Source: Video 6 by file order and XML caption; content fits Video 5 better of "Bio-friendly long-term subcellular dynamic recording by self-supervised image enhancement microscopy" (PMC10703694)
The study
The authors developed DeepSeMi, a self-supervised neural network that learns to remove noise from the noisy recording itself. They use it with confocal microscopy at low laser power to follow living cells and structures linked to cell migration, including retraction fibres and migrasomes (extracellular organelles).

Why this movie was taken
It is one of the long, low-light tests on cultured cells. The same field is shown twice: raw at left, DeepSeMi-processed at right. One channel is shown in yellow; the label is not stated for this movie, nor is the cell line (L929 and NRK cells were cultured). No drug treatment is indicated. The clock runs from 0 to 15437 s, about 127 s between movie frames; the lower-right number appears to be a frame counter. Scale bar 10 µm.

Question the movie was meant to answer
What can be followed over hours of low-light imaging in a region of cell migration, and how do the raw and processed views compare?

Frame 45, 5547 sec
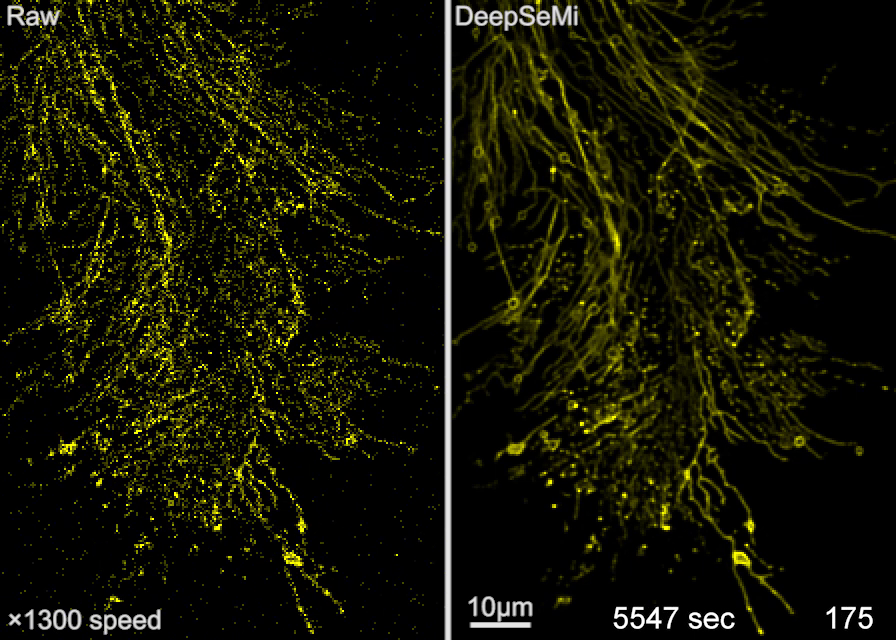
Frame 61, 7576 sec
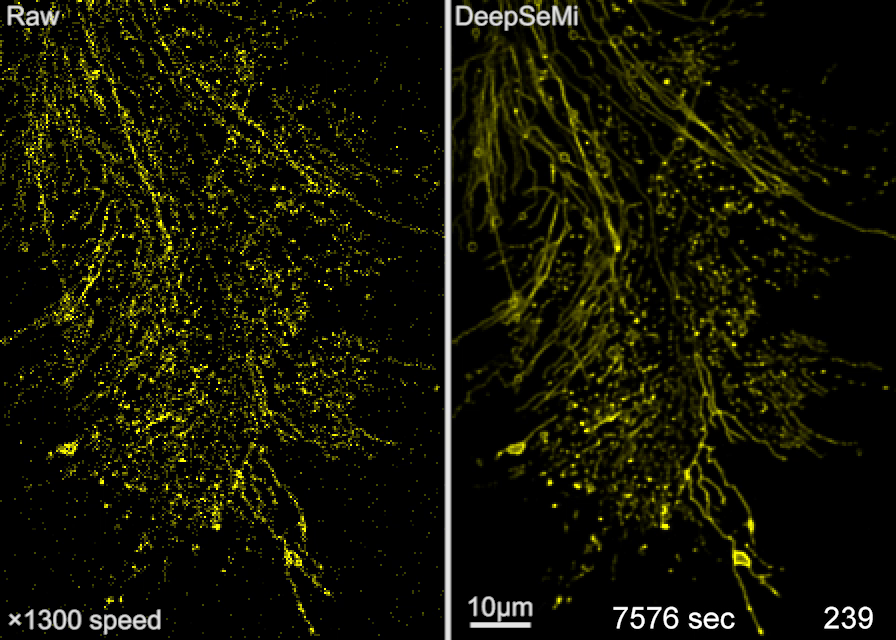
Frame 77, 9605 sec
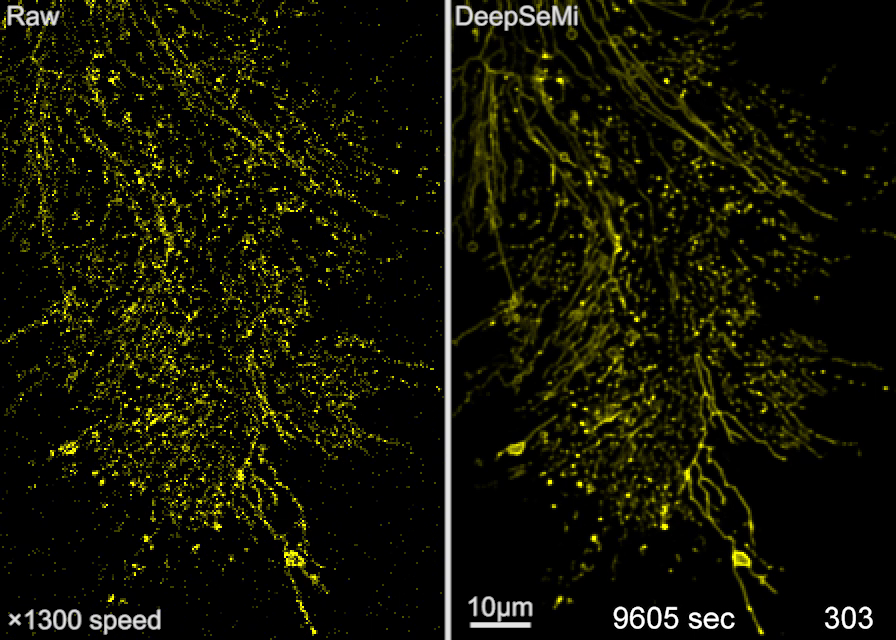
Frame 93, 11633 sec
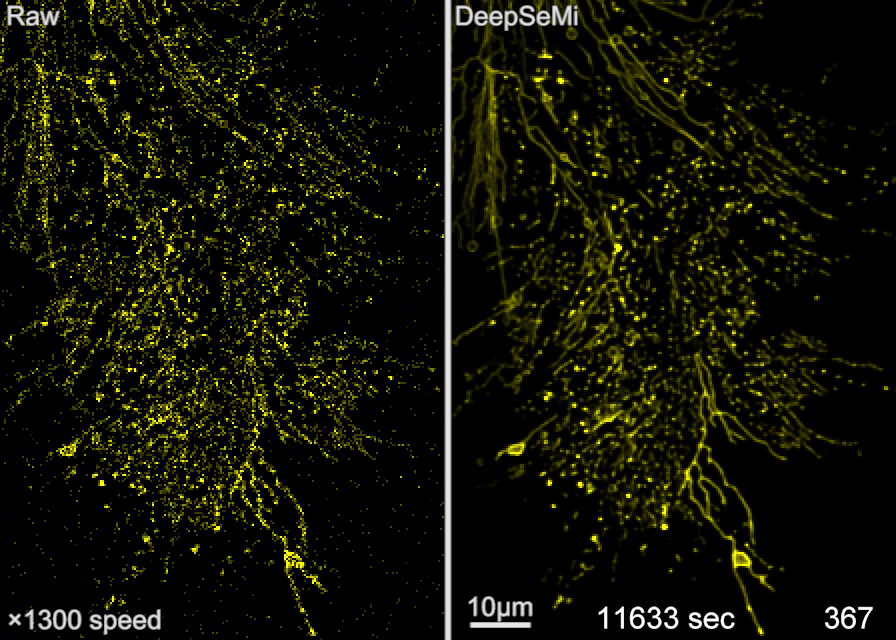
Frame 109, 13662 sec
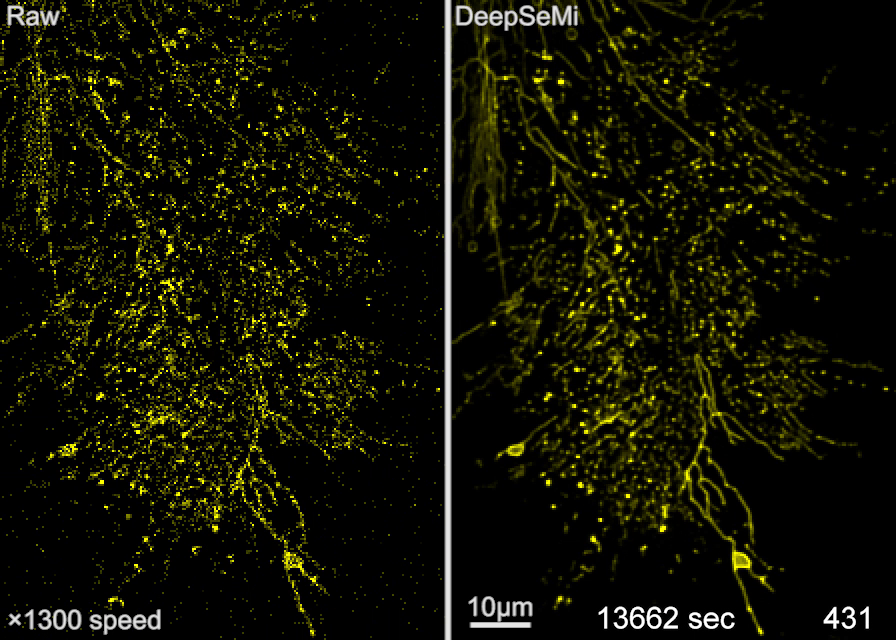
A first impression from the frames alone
A thick retraction-fibre bundle parts hours after the cell left and then goes slack, unlike the in-place beading of finer fibres. Seen: the bundle is continuous in raw and processed views until about 8210 s and has a gap beside its arched end by about 8590 s. The distal part stays straight a little longer and then becomes wavy. The arch keeps its curve for about ten minutes and then collapses into compact spots. Known: thin membrane tubes can pearl and sever. Inference: cell-free bundles may keep tension for more than two hours and fail by a second route, parting and slackening followed by slow rounding against adhesion. The arch was there before the break, so curvature alone does not prove recoil.

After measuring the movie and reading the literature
One trailing membrane bundle parted and lost straightness
More than two hours after a migrating cell's body left the view, one thick bundle of the membrane threads behind it parted within about four to six minutes and shifted sideways at nearly the same time, whereas one measured thin thread broke into beads in place and one other thin group also parted, so the behaviour is not shown to be special to thick bundles.

The decisive tests cannot be run on this film: no laser cut, no actin or adhesion label, no 32 s original data, no view beyond the upper edge. Tension, cause and a cell-free state are therefore untested. What follows rests on one thick bundle and two thin-fibre sites.

A migrating cell leaves thin membrane tubes, retraction fibres, on the surface. They are known to break and round up into strings of vesicles called retractosomes. The first reader proposed that a thick bundle fails by a second route, parting and then going slack.

The parting is real. The bundle is continuous up to frame 66 (8210 s). Beside its arched end, raw signal then falls from 574+-92 to 409, 99 and 2 in frames 67-69 and stays at background. Drift is at most 0.1 px and a control area keeps its brightness.

The bundle also loses straightness, but not later, as claimed. About 15 um below the gap its brightest line moves 4-5 px (0.7-0.8 um) in both views, and the processed view shows this at frame 66, one frame before the gap. Signal there also redistributes at frame 66. A distal release may thus have come first. Against a clean recoil, the mean position moves only about 1 px, the swelling by the gap moves 1-2 px, and a fading strand could unmask its neighbour. The arched stump shrinks to a spot by frame 80, though two arch spots were there already.

Beading differs from one fine fibre. In the processed view the distal bundle dims by more than half with bead contrast at or below 0.20 through frame 73; the fine fibre goes from 0.17 to above 1.1 in place with unchanged brightness. But raw contrast in the bundle does rise after frame 67, so pearling within it is not excluded.

The contrast with finer fibres fails as a rule: one of the two thin sites also parted, at frames 38-42, with a curled stub that brightened. Neither of two other movies showed a comparable case, though neither was suited to it.

The paper reports broken-off and 'wobbly' fibres, and Fig. 4l,m shows another field turning into dots; it does not describe this event. The nearest paper I opened, PMC7617726, gives breakage followed by pearling. The original retractosome paper could not be opened. What is left as new is the timed parting and shape change of a single bundle: a modest new case of known fibre breakage.

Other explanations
1. A distal anchor or crossing fibre let go first and the gap followed. For: change at path 128-140 by f66, one frame before the gap. Against: the denoiser may mix neighbouring frames, and raw is too noisy for single-frame order. About 35%; a version of relaxation, so it overlaps the best reading.
2. Unresolved pearling and strand-by-strand loss, i.e. ordinary retractosome formation inside a bundle. For: stepwise processed fall (f67, f69), raw CV rise after f67, spots at the end, peak shift could be a neighbour unmasked. Against: processed CV flat until f73. About 30%.
3. Part of the bundle left the focal plane. For: bundle box lost 11% (570 to 508) and the arch gained only about 3 of 11 units lost by the gap. Against: other fans also lost 14% and 11% over the same frames, lower control unchanged. About 10%; one optical section cannot exclude it.
4. The departed cell still pulled on the fibres: they run out of the upper edge; the cell body left view at about f4-6. About 15%, untested.
5. Denoiser artefact, drift or bleaching. Against: gap in raw, drift at most 0.1 px, lower control 288-296 throughout. Under 3% for the gap; larger for single-frame timing in the processed view.

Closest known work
Nearest opened: PMC7617726 (review, passages opened): retractosomes form after retraction fibres break, the membrane pearling into connected spheres. Same: break, then beads. Left as new: one bundle with timed parting and near-simultaneous loss of straightness; no mechanism.
PMC10703694 (source, opened): broken-off, wobbly fibres; no bundle or break kinetics.
PMC11473597 (passages opened): retractosomes form within minutes along broken-off fibres; no mechanics.
PMC9950420 (passages opened): tension jumps make single membrane tubes pearl; not surface-bound bundles after the cell has left.
PMC9023195 (passages opened): fibres break as the cell leaves; no kinetics.
PMC9525614 (Wang 2022, original retractosome paper): could not be opened; the most likely place for an earlier description.
PMC11900186: abstract opening only; bulging at tube junctions under tension.

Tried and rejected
Hidden pearling before the break: processed bead contrast flat until f73, raw rises after f67, so not excluded. Thinning before the break: in processed, not raw; rejected. Mass budget: arch gains about 3 of 11 units lost; other fans dim too; no conclusion. Bulk recoil: swelling 1-2 px, nearby migrasome under 1 px; not found. Same event in MOESM6: fibres in its zoom stay or fade, no clear snap in sampled frames. Ridge tracing after f70 in raw jumps between neighbours and was not used. A second bundle at left fades over f60-72 but was not measured. Anchor spacing as the deciding factor was considered and dropped: no adhesion data. First script failed on an import.

